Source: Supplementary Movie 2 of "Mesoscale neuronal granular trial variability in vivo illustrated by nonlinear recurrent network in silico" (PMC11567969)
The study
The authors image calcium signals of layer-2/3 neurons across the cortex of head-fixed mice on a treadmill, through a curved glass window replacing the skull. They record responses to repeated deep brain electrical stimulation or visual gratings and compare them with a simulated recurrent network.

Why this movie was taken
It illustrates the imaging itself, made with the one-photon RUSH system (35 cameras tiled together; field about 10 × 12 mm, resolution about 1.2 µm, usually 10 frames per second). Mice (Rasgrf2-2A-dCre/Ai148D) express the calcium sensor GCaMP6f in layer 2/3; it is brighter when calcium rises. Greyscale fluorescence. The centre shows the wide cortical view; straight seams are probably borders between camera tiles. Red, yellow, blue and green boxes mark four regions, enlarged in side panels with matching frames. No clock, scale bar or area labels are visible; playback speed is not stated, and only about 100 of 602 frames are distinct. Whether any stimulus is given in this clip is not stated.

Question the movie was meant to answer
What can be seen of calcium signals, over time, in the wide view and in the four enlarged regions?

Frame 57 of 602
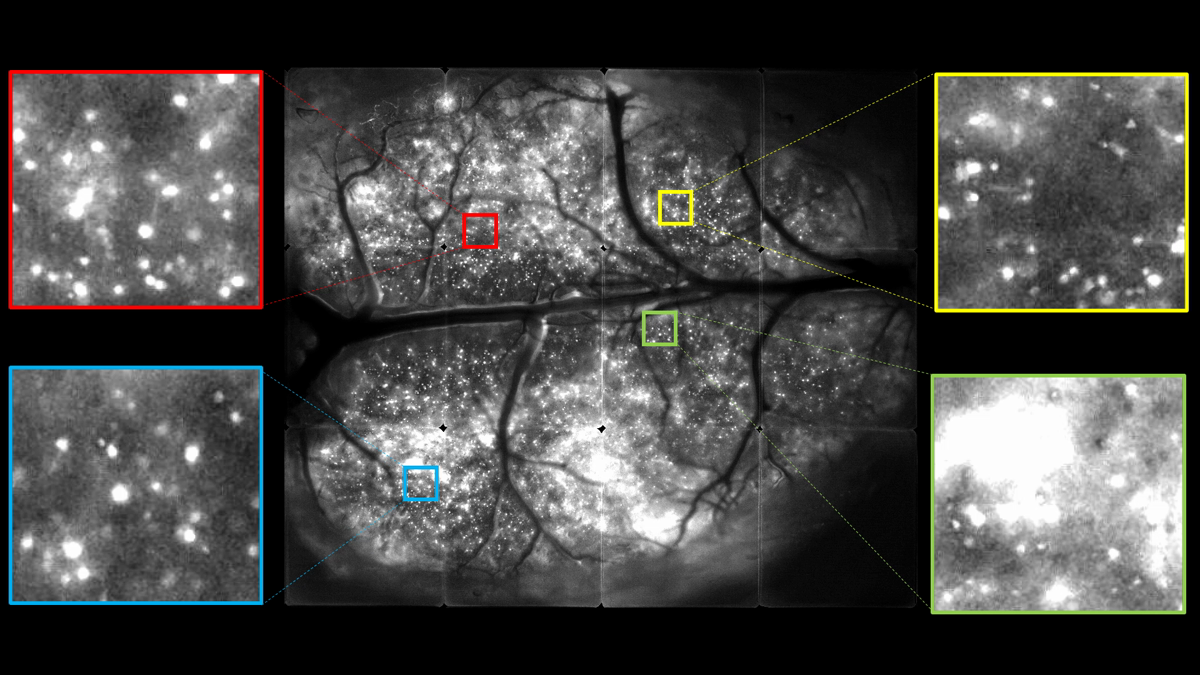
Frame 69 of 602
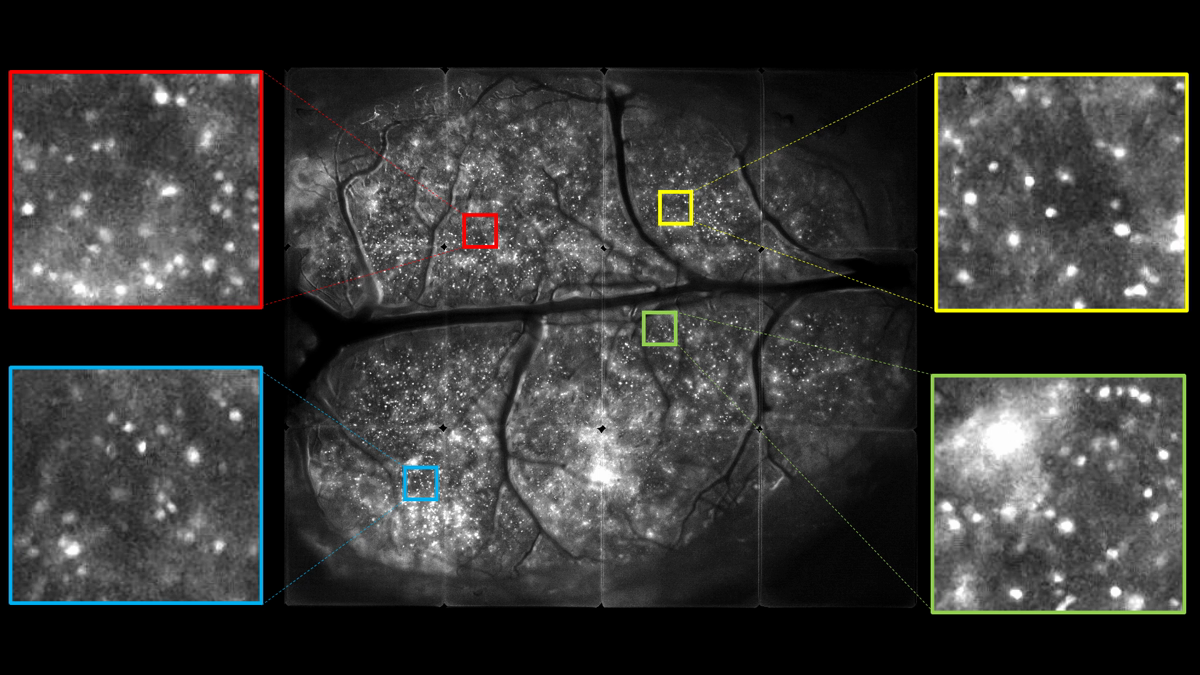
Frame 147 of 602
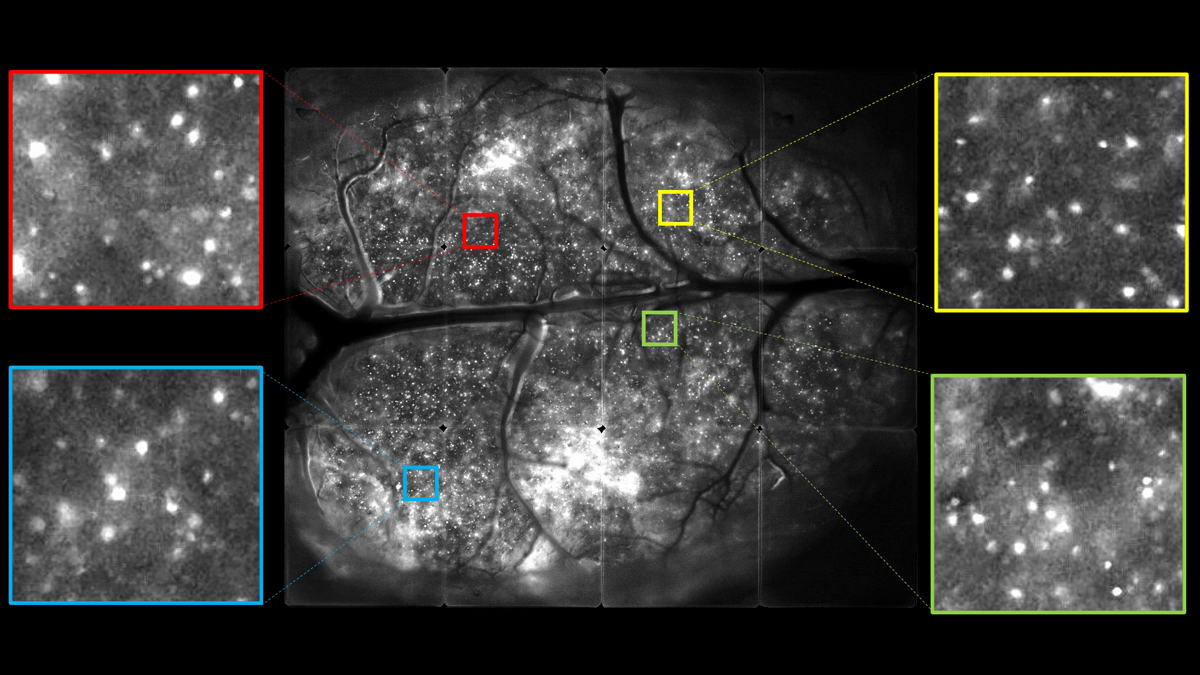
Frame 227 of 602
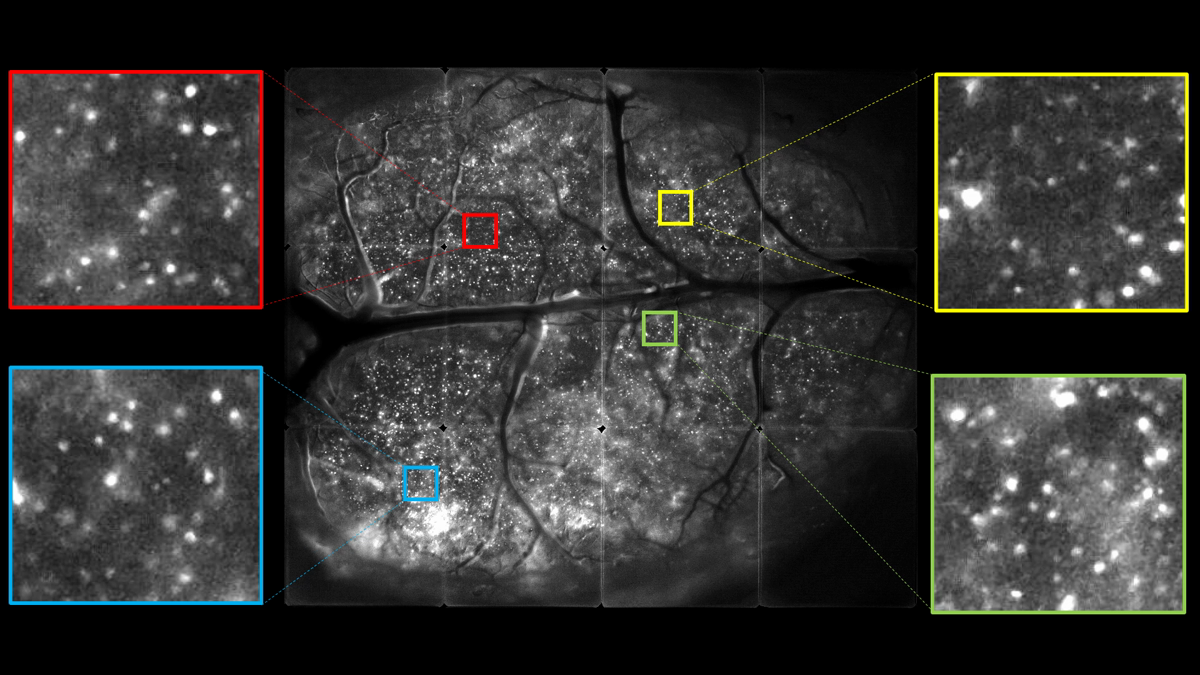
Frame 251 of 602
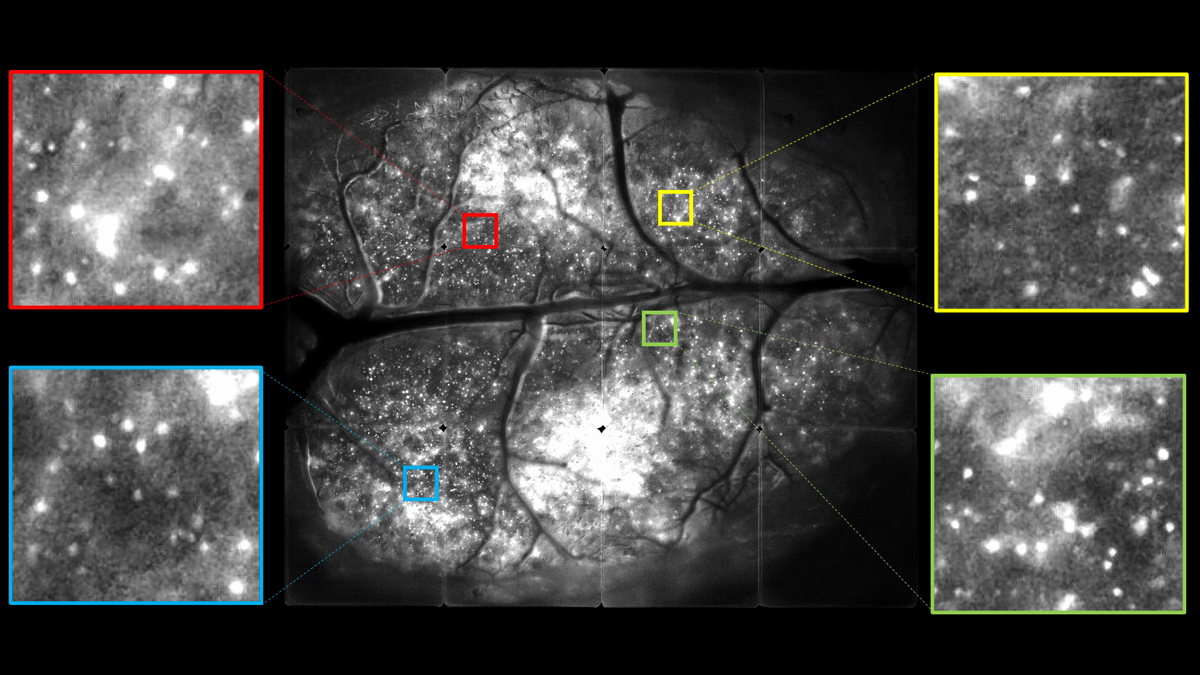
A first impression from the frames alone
Posterior-lateral cortex often flares as a lateral or two-sided episode ends. Several handovers run in the same order. The broad activation at 57 is followed by the posterior-lateral cluster at 63. The somatosensory glow at 221-223 is followed by that cluster at 227, and the flare to 384 by it at 390. The paired activity at 251-257 gives way to a blue-box-border group at 263, that at 269-273 to haze around the box at 278, and the activation at 547 to a still brighter glow at 553. The notes treat these as separate events, and near-zero same-time correlation between the sites would not reveal a delayed relation. Inference: this could be delayed excitation, release from inhibition, or a fixed order of sensory and arousal inputs. Counterexamples exist: posterior-lateral cortex is already bright at 141 before the peak at 147, and flares at 463 after a lull.

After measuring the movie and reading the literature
Touch-area flares sometimes hand over to visual area
In one short clip of one mouse, a back-outer patch of cortex (probably visual) was clearly bright after five of ten sudden dimmings of a body-sense patch, and truly rose in only three, so a fixed order is a hint from a few events and not an established finding.

The claim that posterior-lateral cortex often flares as a lateral or two-sided episode ends needs a repeat in other data, a behaviour trace and a lagged relation. The first two cannot be had here: Movie 1 shows a still cortex and this clip has no running or pupil record. The third came out negative: lagged correlation shows no peak above circular shifts, and what little there is vanishes when the brain-wide episode at 541-559 is masked, while the same test finds the synchrony of the two hemispheres.

What is seen: about 100 distinct images, each shown for six file frames, so each handover is one step of unknown duration. Of six named handovers, three are clear (57-63, 221-227, 383-389), two partial and one absent. At 63 the central patch, probably trunk or limb somatosensory cortex, falls from 169 to 110 grey levels while the posterior patch, probably visual, reaches 3.2 robust deviations. Some spot in this large posterior region exceeds two deviations in 70% of images, which makes such pairings easy to find.

The evidence on order is split. Against: only 4 of 12 posterior peaks follow a bright central patch, where 3.6 are expected, and two-sided episode ends do nothing (p=0.14). For: after ten objectively defined one-sided drops the posterior patch is brighter (p=0.02). It is bright in 5 of 10, newly risen in 3. The effect survives correction over offset definitions (p=0.01), leaving out single events (p 0.01-0.05) and comparison with the moments before onsets (p=0.01). The outer strip peaks soon after 8 of 13 central peaks. But these are the same images that suggested the idea, and offsets outside the named events show nothing.

I favour mostly independent flares that are sometimes adjacent (about 55%, inference), with a real but occasional order at about a third. Delayed excitation, release from inhibition, arousal or a stimulus are all untested as causes.

The nearest paper I opened, PMC5883328, shows that visual and somatosensory cortex have different time courses around running; PMC10120783 finds activity after stopping in M2. What would remain new is a visual flare tied to a one-sided somatosensory ending. The source paper's figures that I opened show same-time correlations and stimulus responses, no such order.

A caution: the red and blue panels hardly follow their boxes and were not used.

Full 10 Hz data with treadmill and pupil traces, and offsets defined beforehand, would settle it.

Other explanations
1. A real but occasional order, one-sided somatosensory offset then visual flare, timed by behaviour or arousal. About 33%. For: offset results, 5 of 10 offsets, directional asymmetry. Against: 5 of 10 offsets show nothing, 1-2 of the 5 positives were already bright, no lagged correlation, post hoc. No behaviour trace to test the cause.
2. Delayed excitation or release from inhibition between the areas. About 5%. For: order at 57-63 and 383-389. Against: Granger null both ways, same-step changes uncorrelated (-0.00); sampling too coarse for synaptic delays (inference).
3. Stimulus-driven flares (gratings or claustrum stimulation). About 3%. Stimulation came every 2-3 min and gratings every few seconds; whether any was given here is unknown and untested.
4. Display, motion or haemodynamic artefact. About 4%. For: no shown correction, unknown scaling, 2.3% saturation at 553. Against: unlit margins stay at 6-9 grey levels, little saturation elsewhere, flares are regional with bright cells. Slow haemodynamics not excluded.

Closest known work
PMC5883328 (opened by passages), nearest: voltage imaging in mice, including Rasgrf2A-dCre; V1 and auditory cortex depolarise then hyperpolarise with running, barrel cortex and LM only hyperpolarise. Same: area-specific time courses of visual and somatosensory cortex with arousal. Differs: filters on running speed; in the passages read, no visual flare tied to a somatosensory offset.
PMC10120783 (opened by passages): wide-field calcium across locomotion start, walk, stop, post-stop; S1 largest in walk, M2 elevated after spontaneous stopping. Differs: the post-offset area named is M2, not visual.
PMC8385384 (abstract opening only): optic-flow analysis of wide-field wavefronts. PMC11136495 (abstract opening only): pan-cortical two-photon, repertoire of activation motifs.
Left as new, if real: a visual-territory flare tied to the end of a one-sided somatosensory-territory flare, here in 5 of 10 offsets (3 newly risen) of one clip.

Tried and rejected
Lagged correlation raw, high-passed, rank, without 541-559, and global-regressed (-0.44 at lag 0, partly forced by the regression). Granger both ways. Pixel maps: 99th-percentile asymmetry 1.10 within the null (95th percentile 1.23); posterior region not singled out. Two-sided offsets. Power: a 2 MAD effect at half of offsets is found 62% of the time, at 30% of offsets 31%, so weak effects could be missed. Enlarged panels as a second readout: red and blue panels hardly track their boxes (r 0.30 and -0.05; blue panel at its 1st percentile at 547, its box at the 98th), and a spatial search found no convincing match for any panel (best r about 0.16; no positive control for that search), so panels were not used. Movie 1 as a repeat: static cortex.

